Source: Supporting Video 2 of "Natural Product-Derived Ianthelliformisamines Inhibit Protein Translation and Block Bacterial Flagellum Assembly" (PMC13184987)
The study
The authors make ianthelliformisamines, antibacterial polyamine compounds first found in a marine sponge, and a more potent derivative, Ian-MPD-1, and study how they act on bacteria.

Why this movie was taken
It belongs to a set of microscope recordings of swimming Escherichia coli K12, here most likely treated with about 6 µM Ian-MPD-1, without added bicarbonate. There is one greyscale panel with no fluorescent marker; the small dark rods are bacteria. Coloured lines are paths drawn by a Python tracking script, one per tracked bacterium; the colours seem only to tell tracks apart. The title counts frames from 0 to 98. Recording was for 10 s at 10 frames per second, so 0.1 s per frame. No scale bar is shown, and exposure time before filming is not clearly stated.

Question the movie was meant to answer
How do individual bacteria move over 10 s in this condition, how far and how fast?

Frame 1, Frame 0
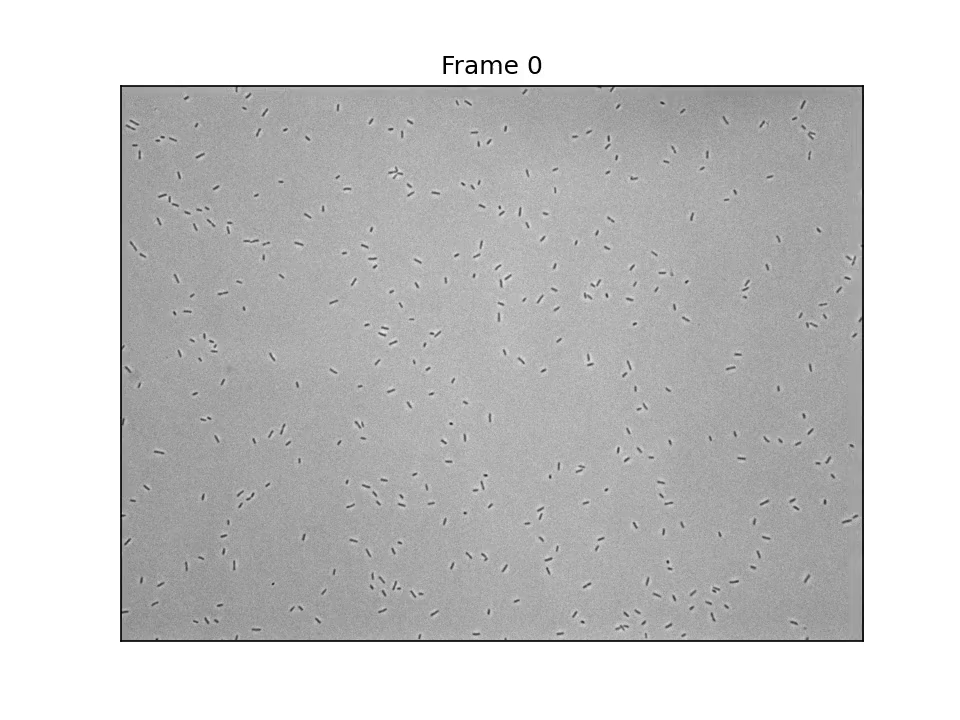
These are about 360 *Escherichia coli* K12 cells in liquid, each a potential swimmer. In this species, a proton motive force across the inner membrane pushes protons through MotA/MotB stators, which turn the flagellar motors and their FliC filaments. Counterclockwise rotation bundles the filaments and drives a run; when phosphorylated CheY switches motors to clockwise, the bundle loosens and the cell tumbles. Run speed depends on the strain: in other work, K-12 W3110 averaged 32 µm/s and the original K-12 isolate ATCC10798 only 13 µm/s (PMC7522084). The filaments are too thin to see here, so cell displacement must stand in for motor output. The treatment, most likely Ian-MPD-1, could slow cells at the filament, which is why a FliC mutant belongs to the set; a weakened proton motive force, jammed motors or surface sticking would also slow them.

At the start the population still looks structurally intact: cells are mostly separate, dark, short rods, with some longer or paired ones probably near division, and no obvious lysis or mass clumping. Most lie flat in one focal plane, so they are probably close to a surface, while a few dots are likely cells seen end-on, tilted or held by one pole. Their axes point in all directions, giving no sign of alignment by flow. No tracks exist yet, so one frame cannot separate swimmers from stalled cells, and dark, intact rods are not proof of energised membranes.

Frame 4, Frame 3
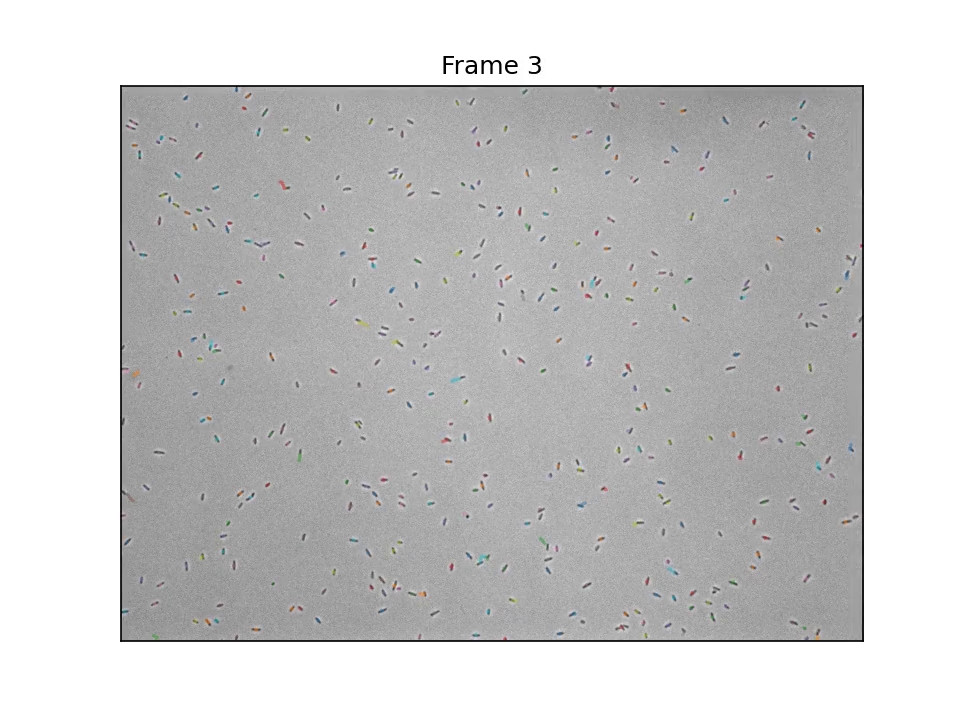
Within 0.3 s the population splits into a large majority that barely moves and a small minority that moves on its own. Most cells keep their places and orientation, with paths no longer than the cell body. About eight have shifted by one body length or slightly more, in different directions, which argues against bulk flow. Taking a body as about 2 µm, these cells made very roughly 7-10 µm/s, faster than diffusion alone and so probably motor-driven, though slower than a healthy run in a fast K-12 strain.

A few other cells turned or tilted with little travel, which could be tumbling, a motor working against surface attachment, or Brownian rotation.

The stationary cells are stiller than unpowered free cells should be. About half shift by less than 0.1 µm, whereas a freely suspended rod of this size should diffuse about half a micrometre in this time. Many are therefore probably held by the glass already. A weakened proton motive force or missing filaments could add to this, but neither alone would pin a cell. Such a short interval also cannot exclude pauses. Cells stay dark and intact, so lysis does not explain the stillness.

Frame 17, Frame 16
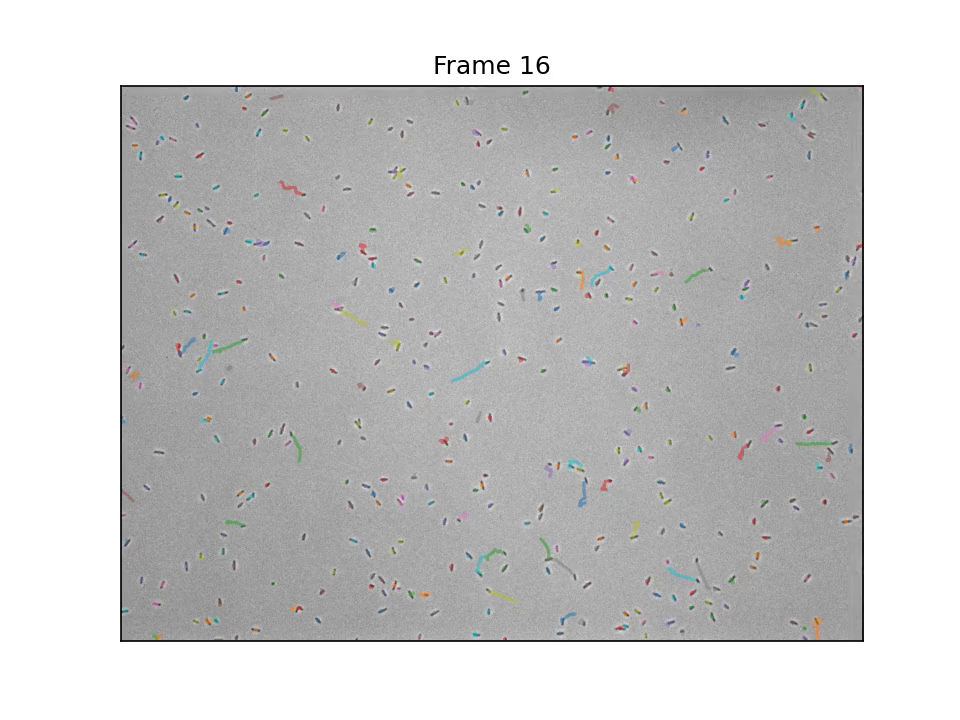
Motor-driven swimming survives in a few dozen cells at most, and it comes in short bursts. Over 1.6 s about two-thirds of the rods shift by less than 0.3 µm, well below the micrometre or so that a free rod should diffuse, so they are probably held by the surface rather than merely unpowered. About 35 cells move more than a body length, and the clearest movers cover roughly two to six. Their paths point in many directions, again excluding drift. The central swimmer covered most of its path by about frame 10, then held its place; others did much the same. Taking a body as about 2 µm, their burst speeds were very roughly 10 µm/s, below a typical run of a fast K-12 strain.

Conversely, a few cells that were still at frame 3 set off later, so stillness did not always mean a dead motor. Some paths kink sharply, which could be tumbles or collisions with neighbours.

This start-stop pattern fits transient surface sticking; a proton motive force too weak to sustain runs could contribute, and the movie cannot measure it. The mobile cells must still have filaments and working stators, so complete loss of motor power across the population is excluded.

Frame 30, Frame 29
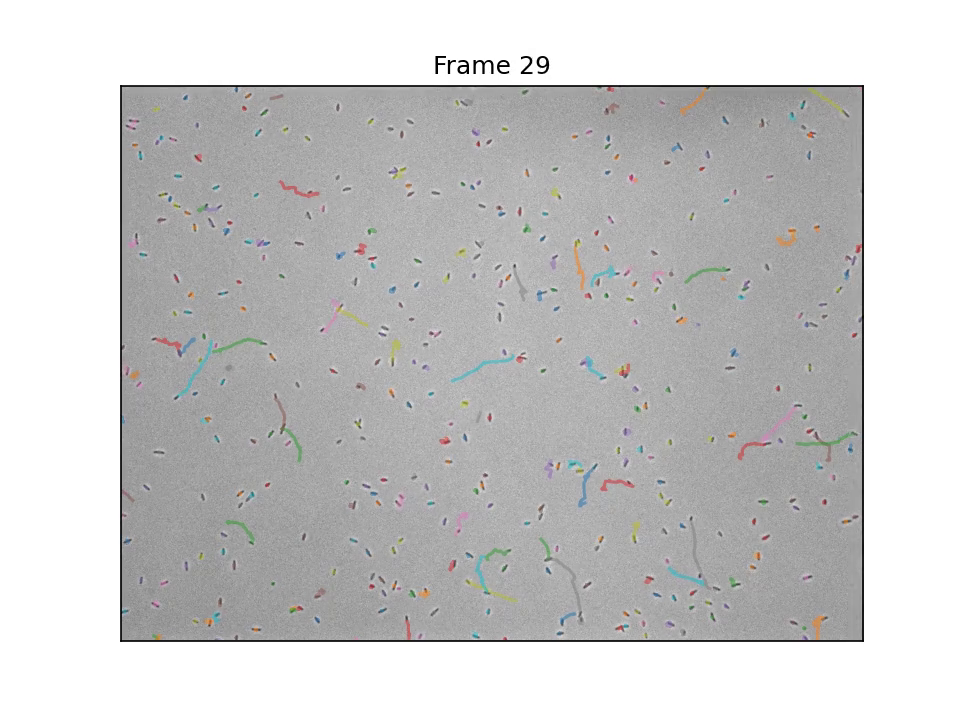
Individual motors still drive cells in bouts, and neither a pause nor a contact means a motor has lost power for good. The central swimmer, which had stalled, set off again and covered about three body lengths, slowed for about half a second on reaching a stationary cell near frame 22, then slid alongside it and was nearly past it by frame 29. Its motors kept pushing while the body was obstructed, and the stationary cell stayed put, so that cell is probably held by the surface.

Just above it, a rod that had barely moved until about frame 22 then ran some three and a half body lengths in about 0.7 s, very roughly 10 µm/s at a 2 µm body length. A swimmer further up and to the right restarted at nearly the same time after a pause of almost a second, ran about four lengths at a similar speed and came alongside a stationary cell. Motors that can restart this quickly must still have usable proton motive force, so brief surface trapping is a plausible cause of these pauses, though fluctuating membrane energy would also fit.

Several paths bend smoothly, as in swimming near a wall, where the counter-rotating body and filament bundle steer the cell. Their mixed handedness makes this tentative.

Most cells remain in place, and the movie cannot show whether they are also de-energised or non-flagellated.

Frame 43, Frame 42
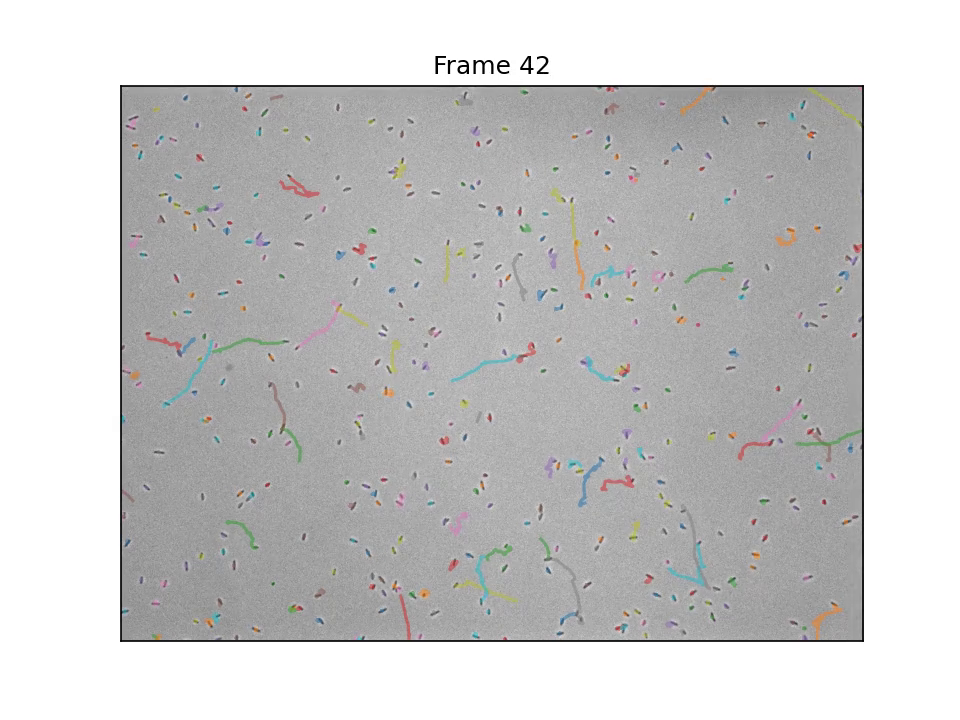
The working motors hold a steady, moderate thrust, and some cells appear able to reverse. Above and to the right of centre, the swimmer that had come alongside a stationary cell slips past it and runs straight for about six body lengths over the interval, very roughly 9-10 µm/s at a 2 µm body length. The stationary cell is left behind, so such contacts divert or delay swimmers rather than stop them. Another left-field cell creeps, gaining only about three lengths in 1.3 s. This spread suggests that motor power, bundle quality or surface drag differs from cell to cell.

The central swimmer, now clear of its neighbour, travels about two lengths further and then stalls, turning on the spot from about frame 34 and gaining little after about frame 38. A body that keeps turning without travelling fits flagellar torque acting on a cell snagged by the surface.

In the upper left, a swimmer doubles back beside its own path, and one in the lower right, idle for about a second beside another cell's track, turns sharply and runs again. Motor switching through CheY-P could cause this, but so could collision or wall contact.

Most cells remain in place, and movers show no obvious progressive shutdown.

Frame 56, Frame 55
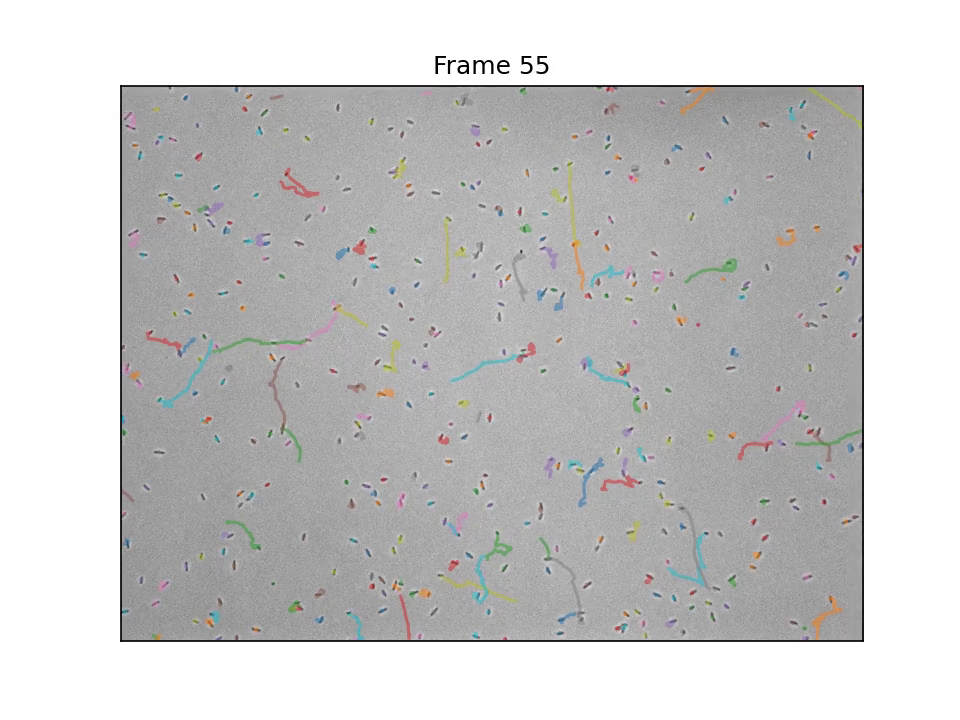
Propulsion persists, but several former swimmers now seem held in place while still moving locally. A cell in the left field, below the long left-field path, another right of centre and the central swimmer have all ended runs in compact knots or loops, which fit flagellar torque pivoting a body snagged on the glass, though Brownian wobble or tight near-wall turns could contribute. This strengthens transient surface trapping as one cause of stalling. The central swimmer's capture is already ending: after turning in its knot for well over a second, it leaves at about frame 53 and heads back the way it came.

Other motors still produce net thrust: the swimmer above centre gains about five body lengths in the first second, very roughly 10 µm/s at a 2 µm body length and no slower than before, then stops near frame 52. A left-side cell advances more modestly, about three lengths, and a new swimmer enters from the lower edge. Two cells meeting head-on on the left slide past each other in adjacent lanes, and both continue.

Most cells stay put and intact. A swimmer stopping is not evidence of population-wide de-energisation.

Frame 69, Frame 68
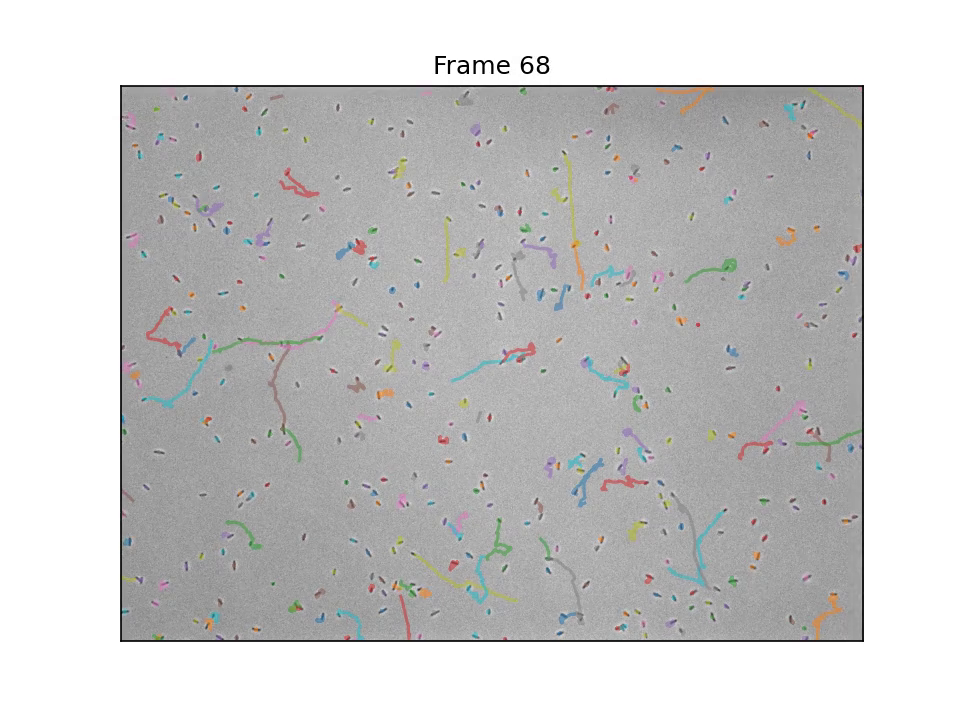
Trapped cells are now breaking free, so motor output outlasts many stalls. The left-field swimmer that ended in a knot has moved on by about two body lengths, while the looping cell right of centre remains held. Surface capture is therefore probably reversible for some cells and longer-lasting for others.

The central swimmer, out of its knot, retraces about three lengths beside its own incoming path, passing its old neighbour, which still turns about one spot without leaving. On the far left, another cell turns sharply and covers about four lengths, mostly by frame 62, roughly 10 µm/s at a 2 µm body length. In other *E. coli*, jammed cells escape by re-forming the bundle toward the opposite pole, usually through motor switching but also without it (PMC7326100). The central escape could be of that kind, but the body turned on the spot before leaving, so the same pole may still lead. It sat too long to be a simple rebound.

Meanwhile, the swimmer above centre gains under two lengths. Because cells stall and restart out of step, and most others remain in place, there is still no sign of a synchronous loss of proton motive force.

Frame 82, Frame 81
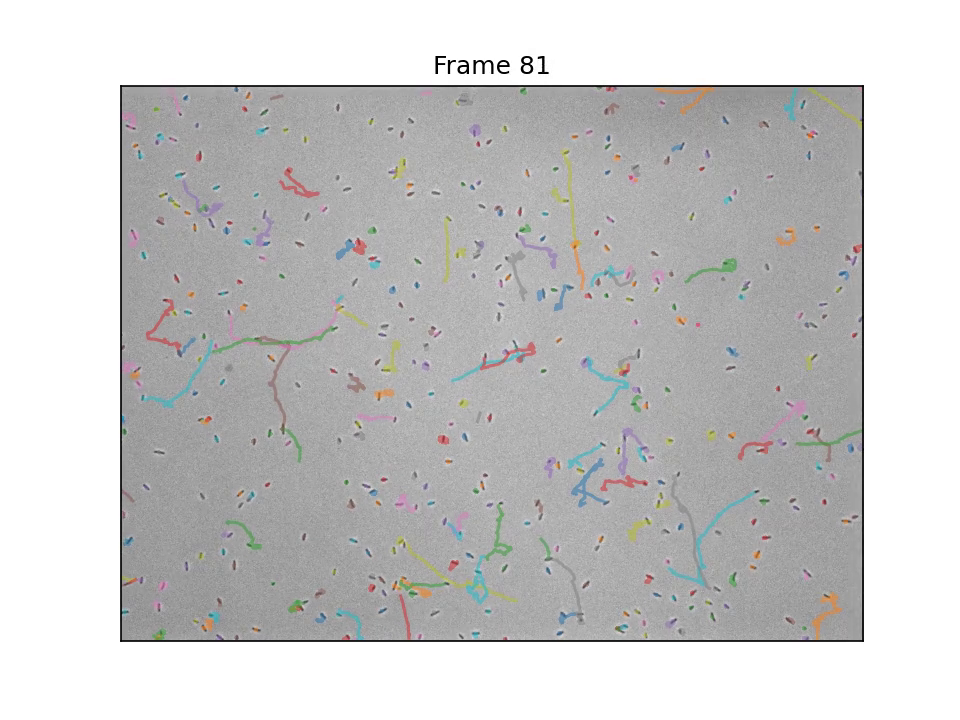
The working motors continue to fire in bouts, and the moving minority keeps changing, so thrust has not run down after 8 s. The centre's long rod, which had turned about one spot since the recording began, breaks away at about frame 76 and covers about two body lengths. A cell held for over 7 s can therefore still be energised and flagellated, which favours surface trapping for at least some of the still cells.

The centre swimmer goes about three lengths further along its incoming path, pauses and pivots from about frame 75, then starts off on a new heading, as a run followed by a tumble or a brief snag would look. In the upper left, a different swimmer from the one that doubled back earlier leaves its tangled turn and gains three to four body lengths. A cell right of centre turns sharply and travels four to five. The lower-right swimmer adds about five lengths over 1.3 s, roughly 8 µm/s at a 2 µm body.

On the left, a cell leaves the long left-field path at about frame 72 with an abrupt turn and is still swimming at frame 81, some three lengths on. A tumble could redirect it like this, as could a collision.

Conversely, the swimmer above centre and the left-field cell freed from its knot gain almost nothing, so escape need not last. Most rods remain in place; any inhibition that arrested them probably preceded filming.

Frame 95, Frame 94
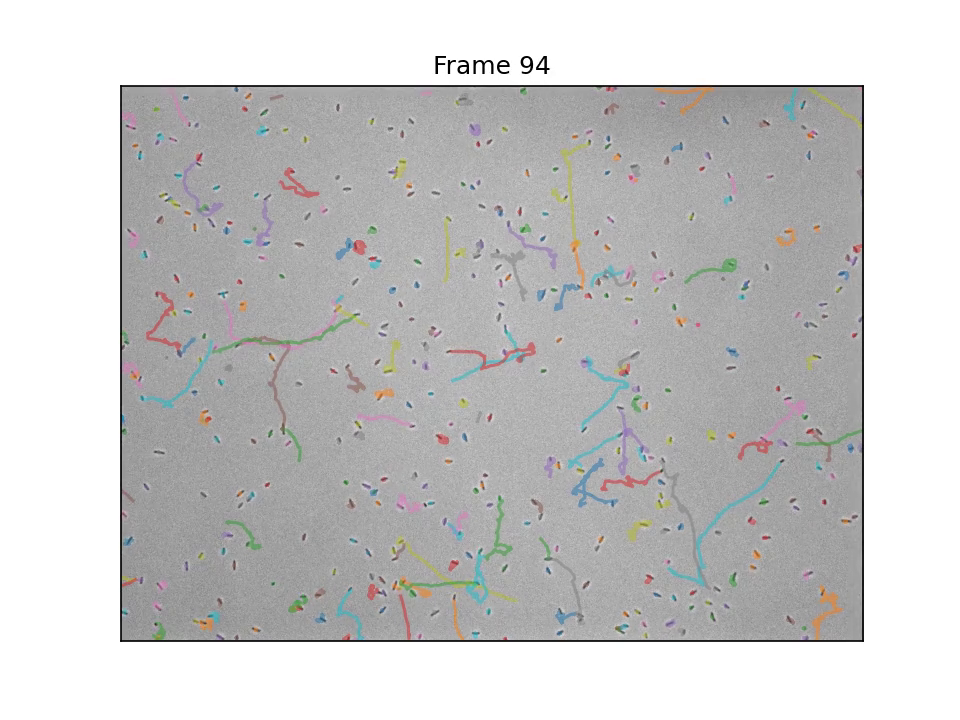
Flagellar motors in the mobile minority still deliver thrust at 9.4 s, and stalled cells keep restarting. The swimmer above centre, idle at the last note, turns sharply and gains about three and a half body lengths. The centre cell travels about five lengths on its new heading, away from its incoming path. Continued travel in a new direction shows a powered run after its escape, whether that escape used a reversed bundle or a turn of the body. The long rod that freed itself nearby adds about two lengths.

The lower-right swimmer gains nearly six lengths, roughly 9 µm/s at a 2 µm body. A newcomer from the lower edge covers five to six at a steady 8-9 µm/s without slowing. Steady modest swimming suggests that trapping alone does not explain the speeds; wall drag, weaker proton motive force, a poor bundle or a naturally slow strain could contribute.

On the left, the cell that had turned off its path swims on until it reaches a stationary rod by about frame 89 and stays beside it, so contact can still capture a powered swimmer.

The looping cell and the left-field one freed from its knot stay put, as do most intact rods. Without the untreated comparison, this stillness cannot be assigned to the compound.

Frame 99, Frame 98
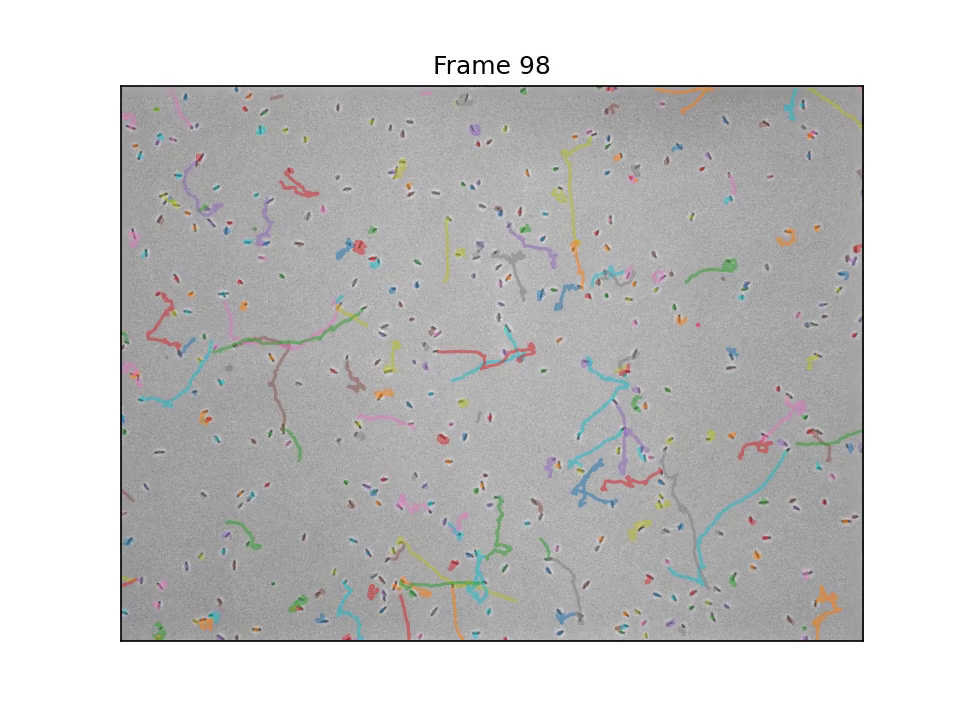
The mobile minority is still motor-driven at the end of the recording, with no sign of rundown. In the last 0.4 s the centre cell holds its new heading and gains about two body lengths, and the lower-right swimmer gains slightly less. Both make very roughly 9-10 µm/s at a 2 µm body, modest for this species. The newcomer from the lower edge keeps pace with them, the cell right of centre advances about one length, and the swimmer above centre, after a pause of about 0.3 s, turns and moves on by just over one. The centre cell's sustained travel supports an escape followed by a real run.

Over 10 s, most rods stayed intact but went nowhere, while a few dozen moved in slow, interrupted bouts. Surviving propulsion rules out complete loss of motor power in every cell. For the rest, surface holding is the best-supported reason for stillness, because many barely shift even by diffusion; a reduced proton motive force or missing filaments may lie behind it or add to it. Separating these would need the control and FliC-mutant movies, plus a direct measure of membrane potential.

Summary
*E. coli* swims when proton motive force drives MotA/MotB stators to turn motors and their FliC filaments; bundled filaments push a run, and motor switching reorients the cell. About 360 intact rods filled the field at frame 0. By 0.3 s most were barely moving, while a few swam in different directions, which argues against drift. By 1.6 s (frame 16), about 35 had travelled more than one body length and up to six, in bouts at very roughly 10 µm/s. Swimmers meeting still cells slid past them (frames 22-33). From 2.9 to 6.8 s, cells stalled, wobbled in compact knots and sometimes restarted out of step, fitting reversible surface trapping plus working motors. The centre cell left its knot at about 5.3 s, retraced its path, paused at about 7.5 s and then ran on a new heading to the end. Its long neighbour, which had turned about one spot for over 7 s, swam off at about 7.6 s. Most rods stayed in place throughout. Motor power was never lost everywhere, and no rundown appeared, so any inhibition that arrested the majority probably preceded filming.

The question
Largely answered in relative units. About four-fifths of the cells stayed within one body length for 10 s. Roughly a fifth moved further, and under a tenth more than five lengths. With a body taken as 2 µm, the two farthest continuous swimmers, one in the left field and one in the lower right, ended about 43-46 µm from their start (frame 98). That averages 4-5 µm/s, with bursts near 10-14 µm/s, below runs of a fast K-12 strain (32 µm/s) but like the slow original isolate (13 µm/s; PMC7522084). Without a scale bar these speeds are approximate, and track swaps blur the counts.

In the companion movies, assigned by caption order, about 19% of cells moved more than two body lengths within 1.5 s in the probable DMSO control, against 5% here and almost none in the probable FliC mutant. Swimmers were also faster in the control. Many control cells also sat still, so some stillness comes from the preparation. Reduced motility under the compound is supported by one movie per condition; its mechanism is not shown. Many still cells here shift less than free diffusion allows, so surface holding is probably involved, and loss of proton motive force alone would not explain it.

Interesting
1. The centre cell turns in a knot, retraces its path and leaves in a new direction (frames 38-98). This could be an escape by bundle reversal, known in other *E. coli* with or without motor switching (PMC7326100), or the cell may simply have turned round. Sure that one cell did this, unsure how. Test with labelled filaments and faster imaging; a *cheY* mutant would show whether switching is needed, since such mutants can still reverse.

2. Cells knot, stall and sometimes restart, including a rod freed after more than 7 s (frame 76), suggesting reversible tethering by a flagellum or body while motors keep turning. Fairly sure of the stalling, less of its cause. Test by passivating the glass or imaging away from it, with a membrane-potential dye to see whether restarts follow voltage changes.

3. Motility is strongly uneven among apparently similar rods: most stay still while one left-field cell advances almost without pause for 10 s and the lower-right cell cruises from about 5.5 s. This could reflect patchy flagellar gene expression, uneven sticking or uneven compound uptake. Sure of the unevenness, unsure of the cause. Test with a *fliC* reporter plus voltage dye in single cells, filmed before and after treatment.

